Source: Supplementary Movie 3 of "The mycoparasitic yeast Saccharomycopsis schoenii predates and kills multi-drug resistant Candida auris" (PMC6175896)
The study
The authors put S. schoenii together with drug-resistant C. auris and other Candida species and follow what happens by time-lapse microscopy. Earlier work had reported that Saccharomycopsis yeasts can attack some other fungi; C. auris had not been tested.

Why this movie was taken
It follows several S. schoenii cells among C. auris cells (isolate NCPF8985#20, multi-drug resistant) over a long period. Log-phase cells of both species were mixed in equal numbers and seeded on a pad of minimal medium with 1% agarose, lacking methionine. The paper describes C. auris as ovoid and S. schoenii as dimorphic; the elongated cells are therefore taken to be S. schoenii. One greyscale transmitted-light panel (looks like DIC), with no fluorescence visible in the frames seen. The printed clock runs from 0 to 177 min; the caption says 4 images/min over 3 h, but 469 frames imply about 23 s per frame. Authors' arrows may mark some C. auris cells. Scale bar 5 µm.

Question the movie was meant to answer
How do the cells of each species look, grow and change over time when they are together, and does this depend on contact?

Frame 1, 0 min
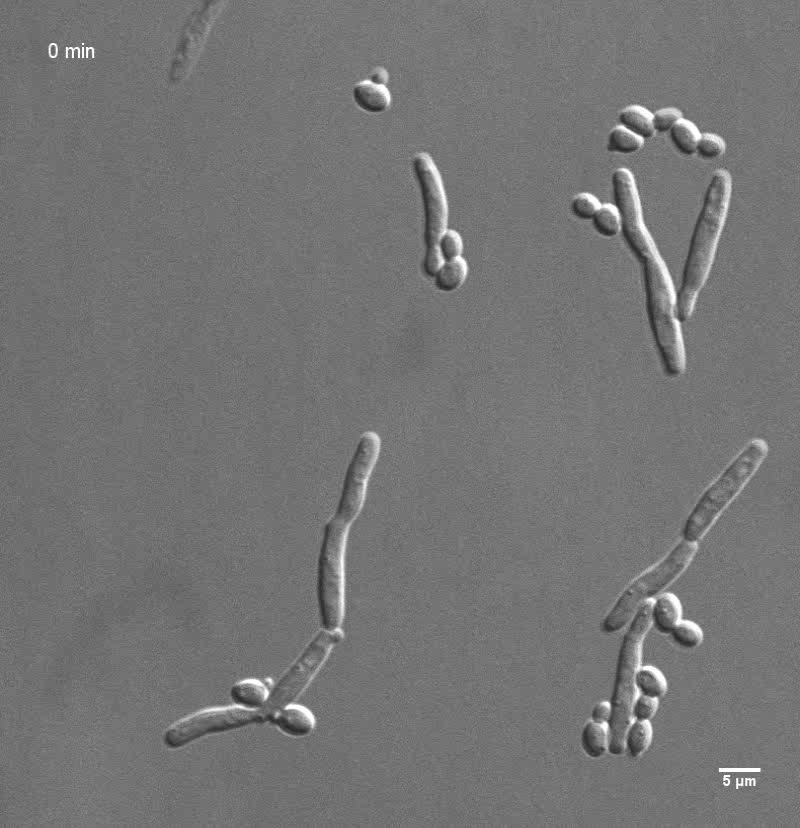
Two yeasts share a methionine-free agarose pad, one a potential predator of the other. The elongated cells, taken as S. schoenii, grow by polarised wall extension and stay joined end to end after division, as the constrictions between them show. C. auris grows as ovoid cells that bud. In earlier work, Saccharomycopsis yeasts lacked the sulfate-assimilation pathway and so needed organic sulfur such as methionine. They attacked other fungi by pushing a narrow penetration peg through the prey wall, killing the cell and probably feeding on its contents. The pad therefore probably starves S. schoenii of usable sulfur, while C. auris should be able to make its own methionine. The test is whether this drug-resistant isolate falls prey, and whether that requires touch.

At the start, C. auris looks intact: its cells are plump and smooth-edged, and several are paired with smaller cells, as expected of a log-phase budding population. Many already lie against S. schoenii flanks or junctions, whereas a lone budding cell and an arched chain near two S. schoenii tips appear free of contact, useful comparisons. S. schoenii looks turgid, with some granules or vacuoles inside. Tiny knobs where C. auris meets one S. schoenii junction could be young buds or early outgrowths; no penetration or collapse is evident.

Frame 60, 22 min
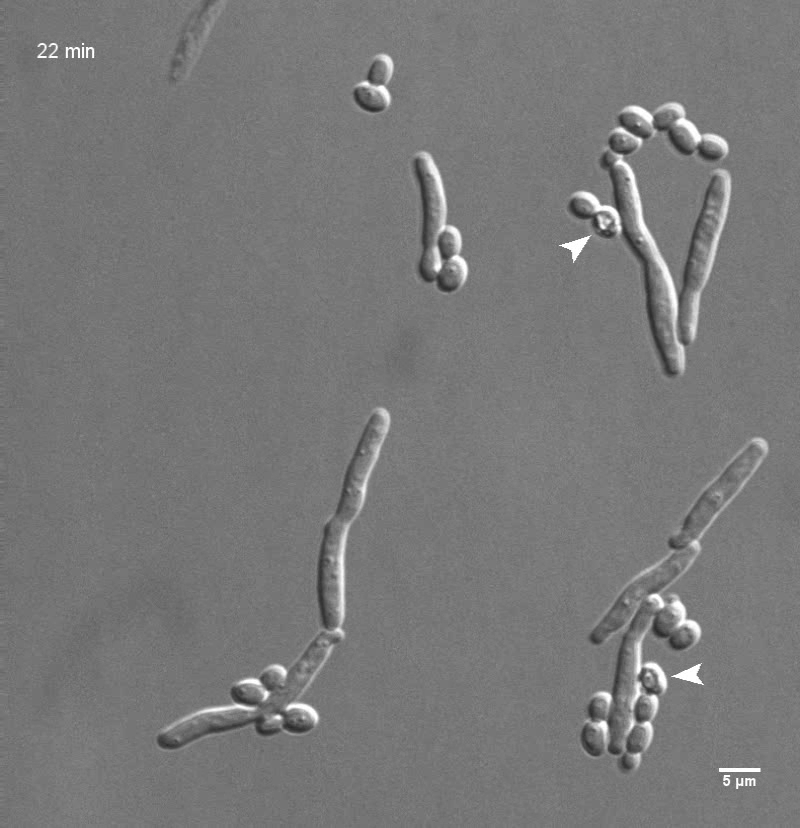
Two C. auris cells pressed against S. schoenii flanks are probably being killed. Both looked intact at 11 min; from about 14 min each developed a rounded inclusion, probably a swelling vacuole, and by 22 min the interiors are coarse and refractile, though neither cell has shrunk. S. cerevisiae attacked by S. schoenii likewise vacuolates before it shrinks (PMC6508603). A tiny dark spot has sat at the second victim's contact since about 13 min; it could be a peg, but its nature is not resolved, so locally secreted enzymes or toxins remain possible. The damage is confined: the first victim's attached partner, which does not touch S. schoenii, stays smooth.

Touch alone has not sufficed so far, since other C. auris cells on S. schoenii flanks look healthy. The knobs at the S. schoenii junction have swollen into C. auris buds, and the lone cell's bud has enlarged greatly, so the medium supports prey growth. Several S. schoenii tips extended by roughly 1–4 µm, so any sulfur shortage has not stopped growth. A new bud from the arched chain now reaches an S. schoenii tip, ending that chain's isolation.

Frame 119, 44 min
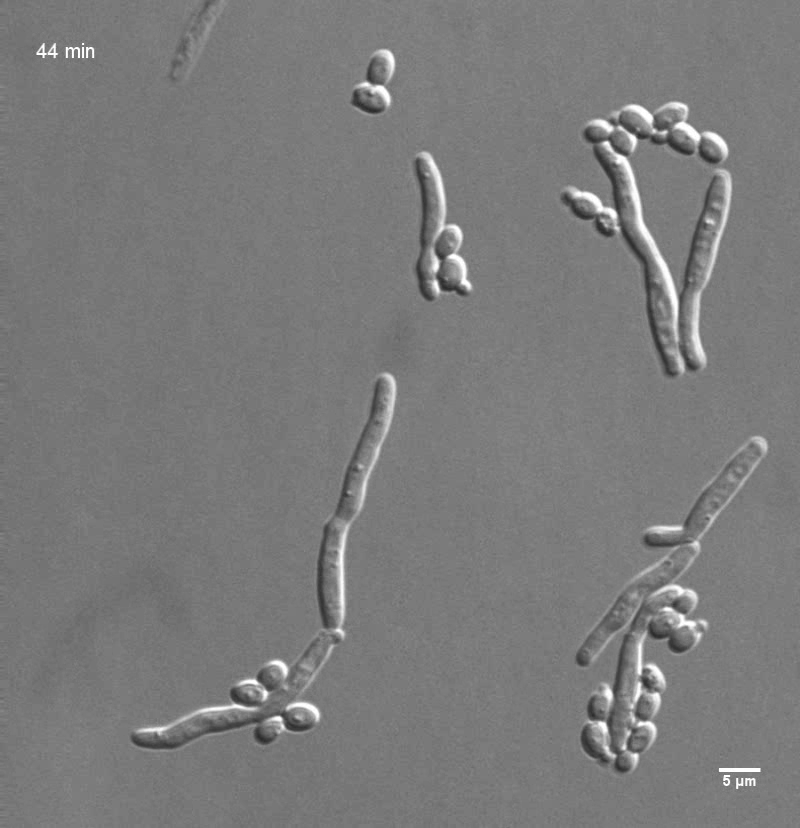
The two attacked C. auris cells have passed from stressed to almost certainly dead. At about 24 min, within roughly a minute of each other although on different S. schoenii filaments, both abruptly lost their swollen inclusions; they then turned granular and shrank without recovering, as expected when a breached membrane lets turgor fall and cytoplasm leak or be withdrawn. About ten minutes had passed since the inclusions appeared. The first victim's attached partner has since put out a new bud on its far side. Damage therefore stays within the touched cell, which argues against a freely diffusing toxin.

No further victim is clear. C. auris cells lying against S. schoenii still bud, including one beside the short S. schoenii cell, so contact may be needed but is still not sufficient, at least over this time.

S. schoenii keeps growing: several tips gained about 3–6 µm, one cell pushed out a side branch near its base, and one tip pushed into the arched C. auris chain. The long chain with no visible kill elongated as much as any, so growth does not yet depend on a local meal; stored sulfur probably suffices.

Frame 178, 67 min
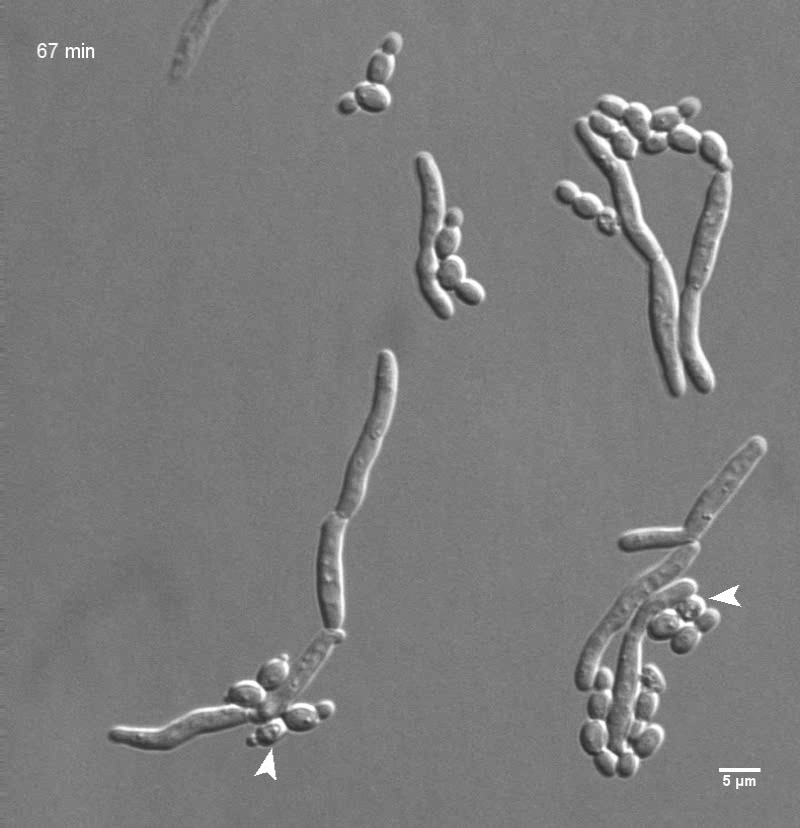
S. schoenii has probably claimed two more C. auris cells, both touching it. One lies under the curved tip of the filament that already bears an earlier victim; the other is below the junction of the branched lower part of the long chain. Both were smooth at 44 min, and by about 63–67 min their interiors have turned coarse and refractile, the same change that preceded collapse before. The junction victim carries a small bud, so an actively growing cell can be killed. Its neighbours at that junction still bud, as do those beside the short S. schoenii cell, which again fits local killing after a variable delay. Penetration remains the likely cause, though no peg is resolved.

The first two victims stay shrunken, while the surviving partner's bud keeps enlarging. Both cells of the contact-free pair now bud, so the pad still supports C. auris.

S. schoenii is dividing as well as elongating. A septum formed near 55 min in the filament that killed the first victim, and its idle lower pole began to grow. Another cut off the long chain's upper cell and parted with a small snap at about 66 min, ending a pause in that tip's growth that began near 51 min. Most tips gained about 2–4 µm, including chains without a visible kill, so feeding cannot yet be inferred from growth.

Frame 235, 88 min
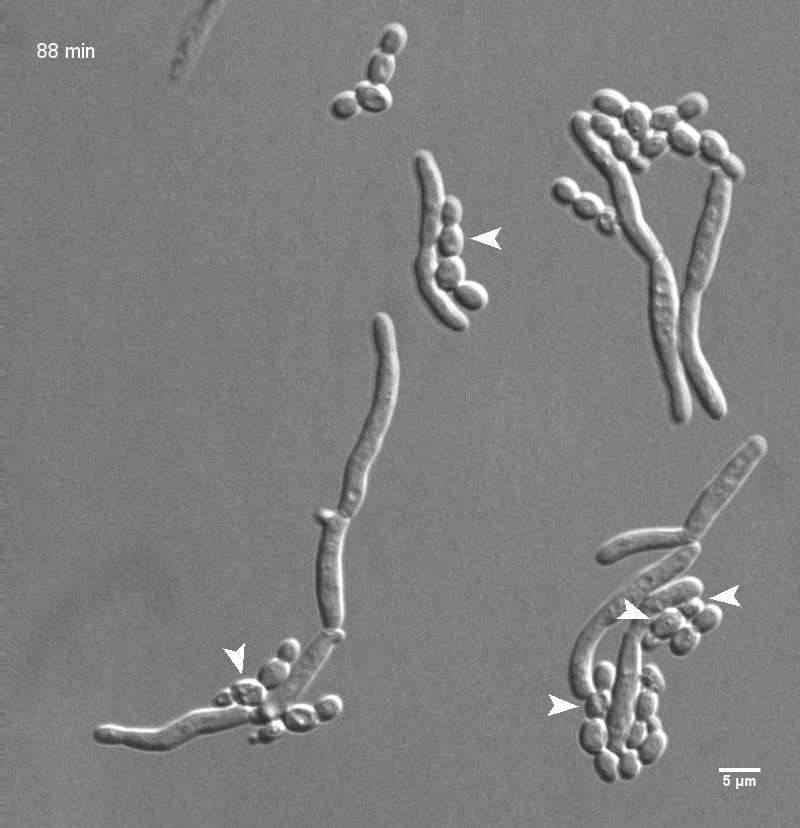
S. schoenii's attack is spreading to several C. auris cells at once, all in contact with it. At the branched-chain junction, a second budding C. auris cell has turned coarse and refractile, and its still-small bud looks disturbed too; the earlier victim there has shrunk. Beside the curved filament tip, the victim of 67 min has collapsed and another cell shows a strongly altered interior. The downward-growing S. schoenii tip reached an arrowed C. auris cell at about 74 min and has stood still against it since, while that cell's interior has become uneven; growth can thus bring new prey within reach, and may halt while the tip attacks. The curved tip has also barely advanced since about 57 min. The arrowed cell beside the short S. schoenii cell has changed only slightly; I would call it early or uncertain.

The contact-free C. auris group stays smooth while its buds swell, again favouring a contact-dependent attack. Yet many touched cells in the arched chain still bud, so susceptibility or delay varies.

The long chain's upper cell, which touches no prey, still elongated by roughly 6 µm. A side outgrowth has appeared from the compartment just below its new septum; with no prey there, it is probably an ordinary new branch after division.

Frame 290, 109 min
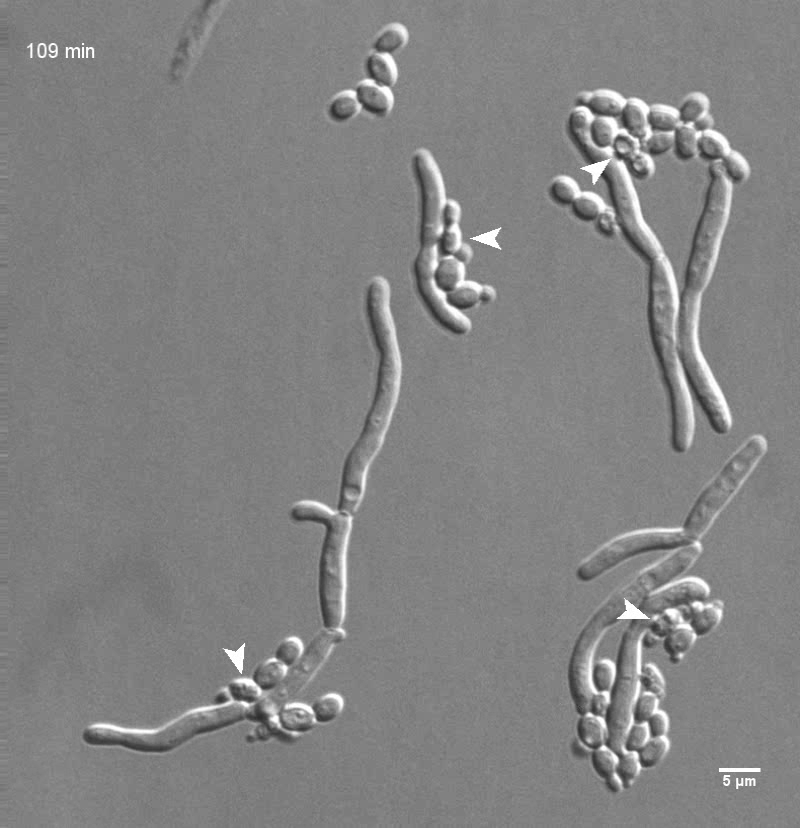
S. schoenii has extended its killing to C. auris cells that had survived contact for over an hour. Beside the short S. schoenii cell, the arrowed prey held a swollen inclusion from about 90 min and collapsed near 101. Its bud above failed almost in step, probably because mother and bud were still connected, while cells below keep budding. In the arched chain, a flank-side C. auris cell, smooth at 99 min, was altered by 102 and its bud is now disrupted too. The arrowed cell under the downward-growing tip collapsed near 100 min. The slow, variable step therefore probably precedes breach; collapse then takes about ten minutes.

Predation may interrupt growth. The short killer's lower tip stood still from about 82 to 105 min; the downward tip and the outer tip of the branched chain also paused, and all resumed at about the time their prey collapsed. Such a pause is known during attacks on S. cerevisiae (PMC11392346). However, an arched-group filament without a kill slowed from about 97 min, so other causes are possible.

The long chain's prey-free upper cell gained about 6 µm, and its neighbour's outgrowth is now an elongated branch. Another S. schoenii outgrowth has emerged among the dead prey at the junction. The contact-free C. auris group stays plump.

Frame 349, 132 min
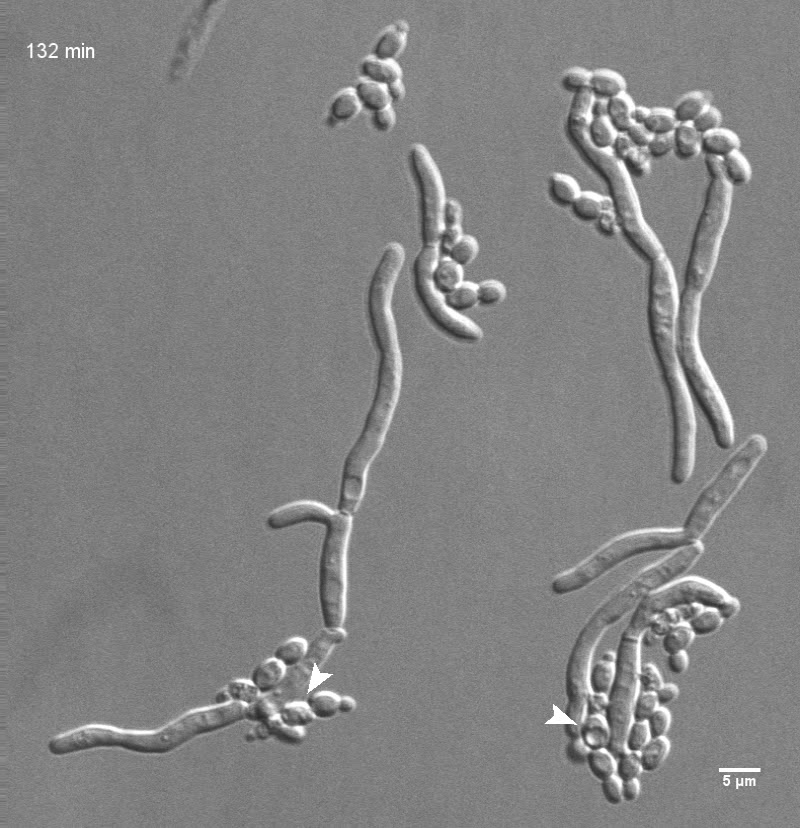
S. schoenii has killed another C. auris cell at the branched-chain junction, after nearly two hours among attacked neighbours. This cell had only an uneven interior at 109 min; it held a swollen inclusion by about 121 and had collapsed by 129. Its outward partner, already full-sized, stays smooth and has made a new bud. Small buds on other victims at this junction failed with their mothers, so damage seems to stop only where mother and daughter have separated. Beside the downward-growing tip, an arrowed C. auris cell now holds a large rounded inclusion; I read this as a swollen vacuole and probable early damage, not confirmed death. The arched-chain victim shrank within minutes of 109.

The contact-free C. auris group has put out several buds, the strongest control yet against general toxicity. C. auris beside older victims also still buds, so the population outgrows its losses in places.

S. schoenii tips gained about 2–6 µm, with or without kills. The curved tip, stalled since about 57 min, has resumed now that its prey are dead and has extended past the remnants. The short killer completed a septum at about 124–132 min, and its long-idle upper pole is just starting to grow, so division probably restarted that pole.

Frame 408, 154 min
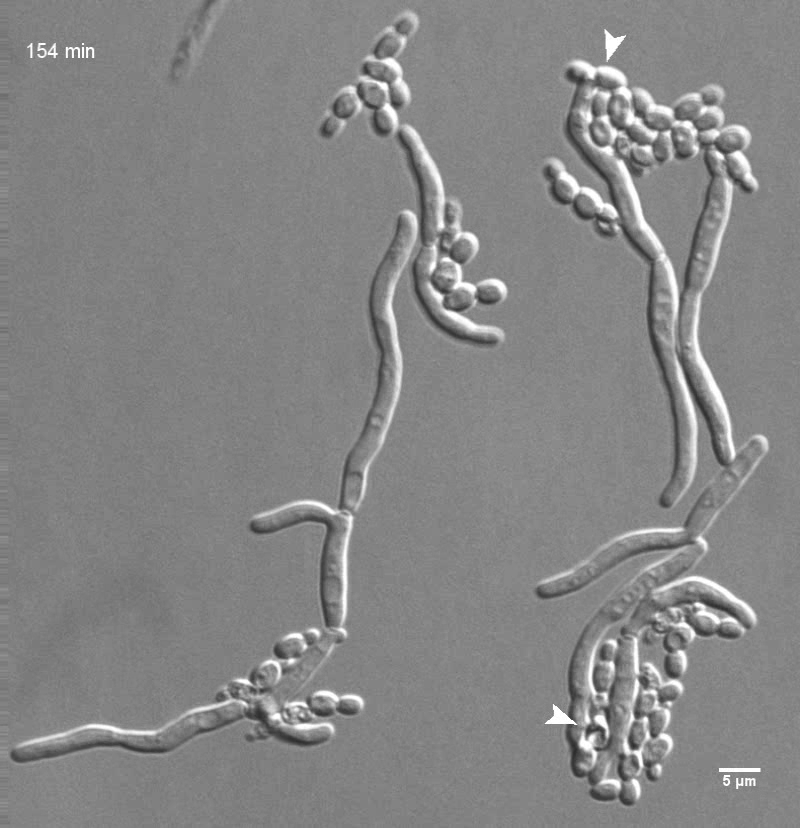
S. schoenii has almost certainly killed the arrowed C. auris cell beside the downward-growing tip. Its swollen inclusion collapsed at about 143–147 min into a shrunken, highly refractile remnant, as expected when vacuole and membrane fail. At the arched chain, the newly arrowed cell touching an S. schoenii tip followed the same course: it and the smaller cell joined to it gained rounded inclusions from about 140 min and lost them at about 150, leaving smooth-looking interiors like those seen just after earlier collapses. Both are therefore probable victims. Against the short S. schoenii cell, another touched C. auris cell holds a large, uneven inclusion and may be next, but it has not collapsed.

The first victim's surviving line keeps budding. The contact-free group also stays healthy, but the short killer's tip has now nearly reached it, so its value as a control is ending.

That killer, newly divided by its septum, gained about 3–4 µm at each end, perhaps fed by prey. Yet the long chain's prey-free upper cell gained about 6 µm, so recent killing is not needed for fast growth. At the branched-chain junction, the S. schoenii outgrowth among the dead prey has lengthened into a tube, a new branch that its neighbours' kills may be feeding.

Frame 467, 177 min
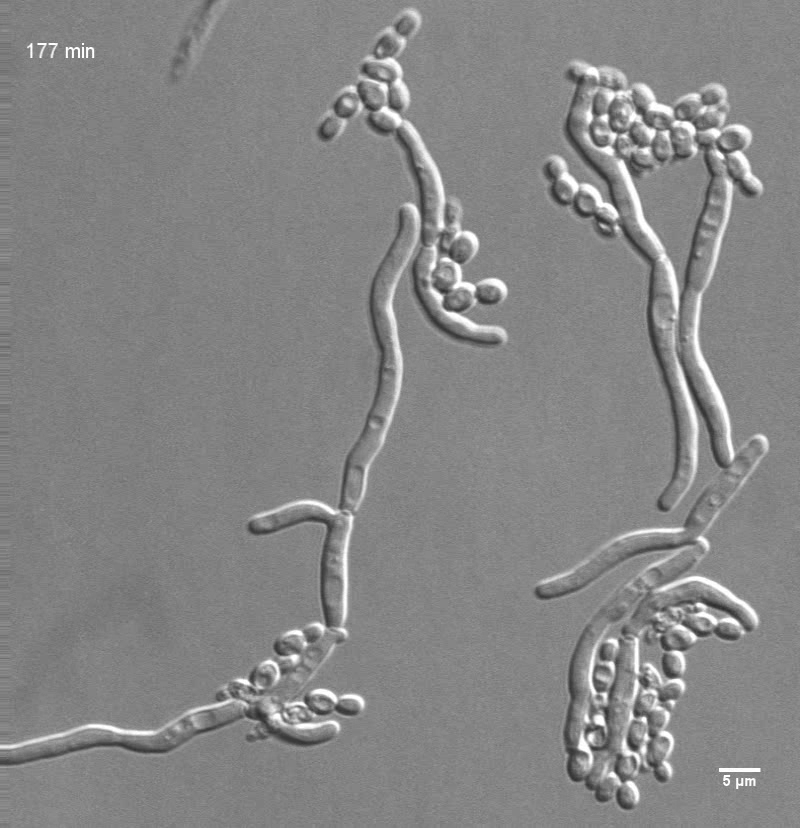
S. schoenii has nearly stopped growing: its measured tips flattened off between about 145 and 160 min and most gained about 1 µm or less here, against 2–6 µm in earlier intervals. The outer tip of the branched chain kept going until it left the field near 159 min, so its later growth cannot be measured. The stop includes the prey-free upper cell and the kill-free filament, so it does not depend on killing.

C. auris slows too. The contact-free group, which had grown more than fourfold in area by 154 min, has expanded little since about 162, and some of its untouched cells now hold large rounded inclusions. In one S. schoenii filament, small inclusions have also given way to fewer, larger ones, probably fused vacuoles. A limit shared by both species, such as exhausted nutrients or a worsening pad, therefore fits better than sulfur shortage alone, since C. auris should make its own methionine.

No new death is clear. The arrowed cell at the arched chain has flattened and turned granular, as after earlier collapses. The large inclusion in the cell beside the short killer persists without collapse, and untouched cells show that an inclusion alone does not mark a victim.

The short killer's tip has reached the formerly contact-free group and tilted one cell, which remains smooth. Clear deaths remain confined to touched cells or buds joined to them.

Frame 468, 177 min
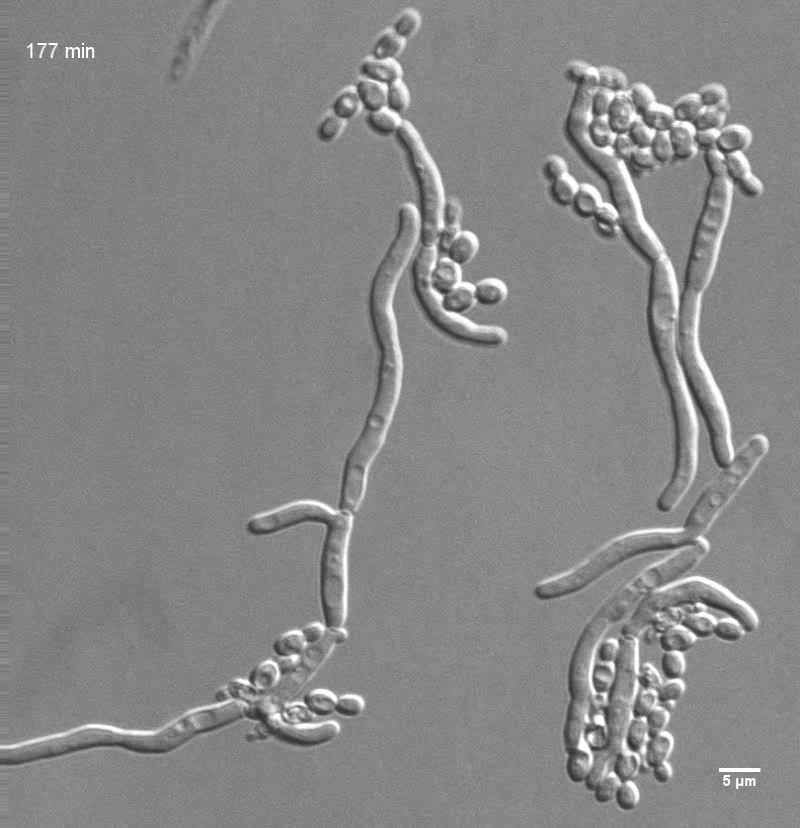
Neither species visibly changed: the clock reads 177 min in both frames, so under a minute has probably passed, too short for measurable tip growth or budding. The lack of movement here therefore neither supports nor weakens the slowdown inferred over the previous interval. The C. auris victims at the branched-chain junction remain shrunken and coarse, together with the small buds that failed with them, while the larger outward partner is still plump, with a rounded vacuole-like inclusion. Damage thus spread into attached young buds but not into this older daughter, as expected if it follows open cytoplasm.

The S. schoenii compartment above them shows rounded, vacuole-like contents. Its faint relief is no sign of lost turgor, because it has looked shallow from the first frame and lies along the direction in which this contrast is weakest. The movie ends with killing well supported at many sites where S. schoenii touches prey, but many touched C. auris cells survive, and the mechanism is unresolved.

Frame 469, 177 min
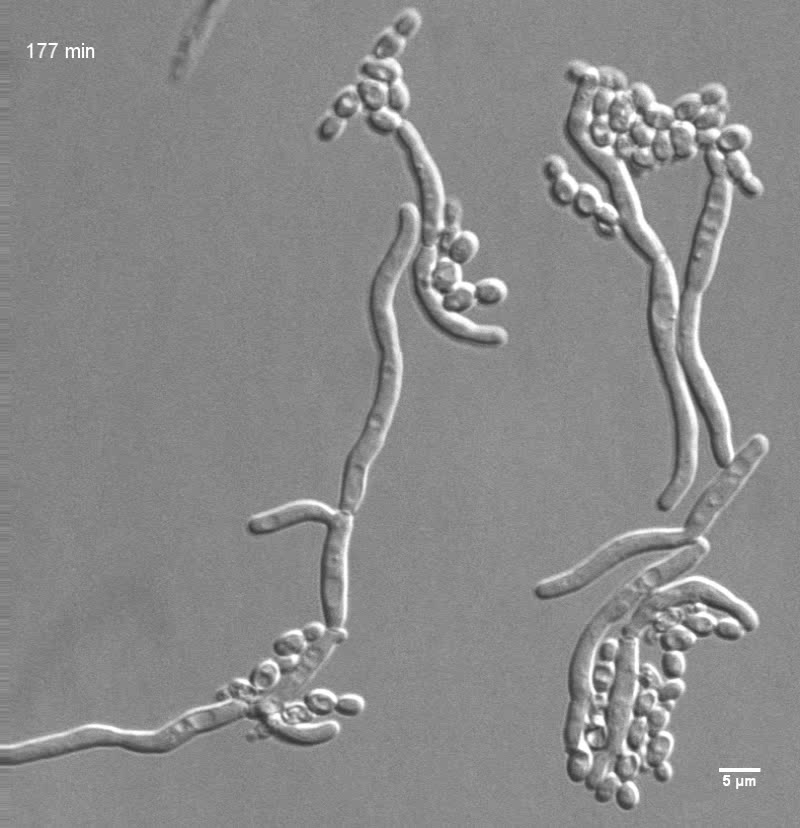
Neither yeast visibly changed. The clock still reads 177 min, so probably less than a minute separates the frames, and even at the 1–6 µm per roughly 20 min seen earlier, S. schoenii tips would advance only about 0.3 µm or less. C. auris budding is slower still. Slight differences inside a few C. auris cells touching S. schoenii are no larger than frame-to-frame variation, so I count no new victim.

The stillness does show that the dead C. auris at the branched-chain junction are stable remnants: they stay coarse and shrunken beside a plump surviving partner. Whether nutrient depletion or a worsening pad slowed both species remains a guess, because this interval cannot test it.

